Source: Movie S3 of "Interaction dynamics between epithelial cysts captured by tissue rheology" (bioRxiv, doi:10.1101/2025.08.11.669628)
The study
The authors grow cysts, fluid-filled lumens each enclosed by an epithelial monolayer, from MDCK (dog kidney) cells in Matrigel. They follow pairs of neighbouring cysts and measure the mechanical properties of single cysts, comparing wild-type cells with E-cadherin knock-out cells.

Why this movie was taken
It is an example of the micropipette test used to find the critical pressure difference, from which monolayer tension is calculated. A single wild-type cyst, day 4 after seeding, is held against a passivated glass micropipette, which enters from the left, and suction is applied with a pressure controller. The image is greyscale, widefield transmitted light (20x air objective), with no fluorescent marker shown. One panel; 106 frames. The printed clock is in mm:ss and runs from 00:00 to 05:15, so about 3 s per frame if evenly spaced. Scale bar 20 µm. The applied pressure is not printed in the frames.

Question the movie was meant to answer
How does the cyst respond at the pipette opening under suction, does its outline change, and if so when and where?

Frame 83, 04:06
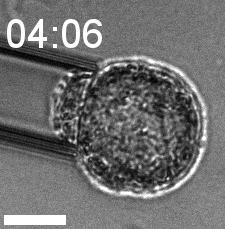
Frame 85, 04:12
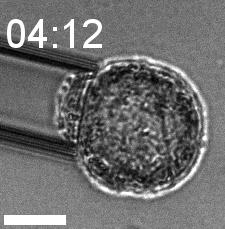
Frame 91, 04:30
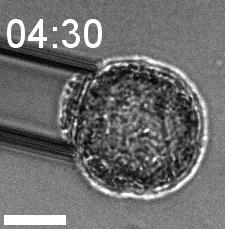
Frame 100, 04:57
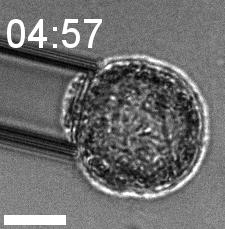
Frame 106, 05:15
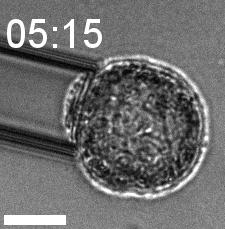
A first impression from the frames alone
The remaining bulge is large in Laplace terms and implies a substantial residual load or a reset wall. Frames: after the recoil at 04:06 the cap relaxes to 6-7 µm and is withdrawing only about 1 µm per minute at 05:15, against a 3 µm starting cap. Inference: depth understates the difference. The starting cap has nearly the cyst's own curvature, so its net suction is close to zero, whereas a 6.5 µm cap needs roughly three quarters of the critical curvature difference. If tension were uniform and unchanged, most of the critical suction would still have to be applied. Otherwise the patch has gained area or lost local tension during about 3 minutes of load, by cortical turnover, junction remodelling or recruitment of tissue past the rim. The notes report that the companion Movie S4 opens with the same cyst at a stable cap of about 6.4 µm, which argues for a settled state.

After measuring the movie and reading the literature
Sucked cyst keeps a bulge after suction drops
In one ball of kidney cells, the tongue drawn into a pipette springs back fast and then slowly when it is let partly go, but stops about 3 µm short of its start, and the pictures alone cannot tell whether some suction was still on or the cell sheet had been stretched out.

The load on the bulge cannot be decided from these movies: no pressure is printed, and the one image-based substitute, cap curvature, failed its control. The deeply held tongue reads the same radius (18.6 µm, 28 frames) as the bulge after recoil (18.0 µm, 8 frames).

What is seen, in one cyst and two of two step-downs, is an incomplete return. An MDCK cyst is a closed epithelial sheet around fluid. In S3 its tongue moves in abrupt steps at frames 21, 42 and 83, as expected if suction is stepped. After the last step it recoils fast, then slowly, ending 2.9 µm beyond its start, 31% of the peak excursion. Absolute depth is uncertain by about 2.6 µm because the mouth is blurred. S3 alone does not show that recoil has finished. S4 begins on the same bulge: its texture matches S3's end (0.93) rather than S3's start (0.48), cyst and rim are shifted together, and the bulge is still for 70 s. S4's own step-down also recoils incompletely within about 3 minutes.

The reader's Laplace arithmetic is right for a spherical cap under unchanged tension (0.72-0.78 of critical). That premise conflicts with the paper, which reports about 0.4 mN/m at baseline and 16 mN/m under aspiration; a simple stretch law brings the estimate down to 0.19-0.25. This shows how model-dependent the number is; it does not show that suction was low.

I favour a patch lengthened during the three-minute load. The authors' parameters give a relaxation time of roughly 90-150 s, with large uncertainty, and the front is rougher after loading (7 of 7 frames against 4 of 4 at similar depth). Evidence against: the tongue almost stops late in the hold, sagitta does not differ between loading and unloading, and the end cap is slightly more curved than the start cap. Substantial residual suction stays at about 30%. Cortex turnover, junction change and tissue recruitment are untested in unlabelled images. The cyst's diameter also stays 2.3% smaller; fluid loss is possible, but a focus or out-of-plane effect is not excluded.

The source does not discuss unloading; Fig. 3A stops at 03:00, and Figs. 4A, S5B and S9 do not show it. Fast-then-slow recovery to a plastic plateau is known for stretched monolayers (PMC8061695), and slow tongue retraction for spheroids in glass (PMC10045894). What is left is one new example, and a practical note: in this cyst the viscosity movie starts on the bulge left by the tension movie.

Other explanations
(1) Substantial residual suction on an unchanged wall: about 30%. For: cyst held throughout, bulge stationary in S4, end cap slightly more curved than start (18.0 vs 19.3 µm). Against: the final depth is below that at the first pressure step, so suction is probably below that step if the wall did not stiffen; uniform tension conflicts with the source's stretch-dependent tension. Not excluded.
(2) Partial lumen deflation with a slacker wall: about 12%. For: diameter 1.1 µm (2.3%) smaller after recoil and in S4; axisymmetric volume 5-6% lower. Against: over half of the drop is already present in the frames just after the first step, so an out-of-plane or focus change is possible; whole-cyst volume is not measured.
(3) Adhesion or friction on glass or rim: about 8%. For: rough front. Against: passivated pipette, immediate first recoil. Not tested.
(4) Recoil merely unfinished: about 5%. S3 alone allows it; S4's stationary start speaks against it unless suction was changed in between.

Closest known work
Nearest: PMC8061695 (opened), review: suspended epithelial monolayers stretched at least 30% relax with a fast phase, then a slower ATP-dependent one towards a plastic plateau. Same: fast-slow recovery and a leftover. Differs: flat sheet, no lumen or suction. What is left as new: one example in an aspirated lumen-bearing cyst, and that the viscosity movie starts on the bulge left by the tension movie.
PMC10045894 (opened), spheroids: in glass pipettes tongues retract slowly at zero pressure and retraction is used to get critical pressure; solid spheroids, residual not examined.
PMC3011006 (opened), Xenopus tissue suction and release: power-law model; loading and release fits correlate poorly, slippage suspected.
PMC9395404 (opened), MDCK II indentation and excess area; a different test.
10 searches of openly licensed titles/abstracts found no paper on the residual bulge of an aspirated epithelial cyst.

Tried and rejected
Curvature as a load gauge: rejected, since the held tongue reads no sharper (R 18.6) than the end cap (18.0). Flat-topped unloading shape: not upheld by per-frame sagitta (p=0.44); the averaged fits of a check mixed frames while the cap was moving. P values treat consecutive frames as independent and are only descriptive. Threshold-onset edges: noisy, start R 34298 µm, and gave end R 13.1 µm, which would favour the reader's high load. Wall-strip correlation is degenerate along the axis. Plateau from S3 alone is undetermined. Volume loss not claimed. Movies S1, S2, S5 and S6 not opened: no aspiration.

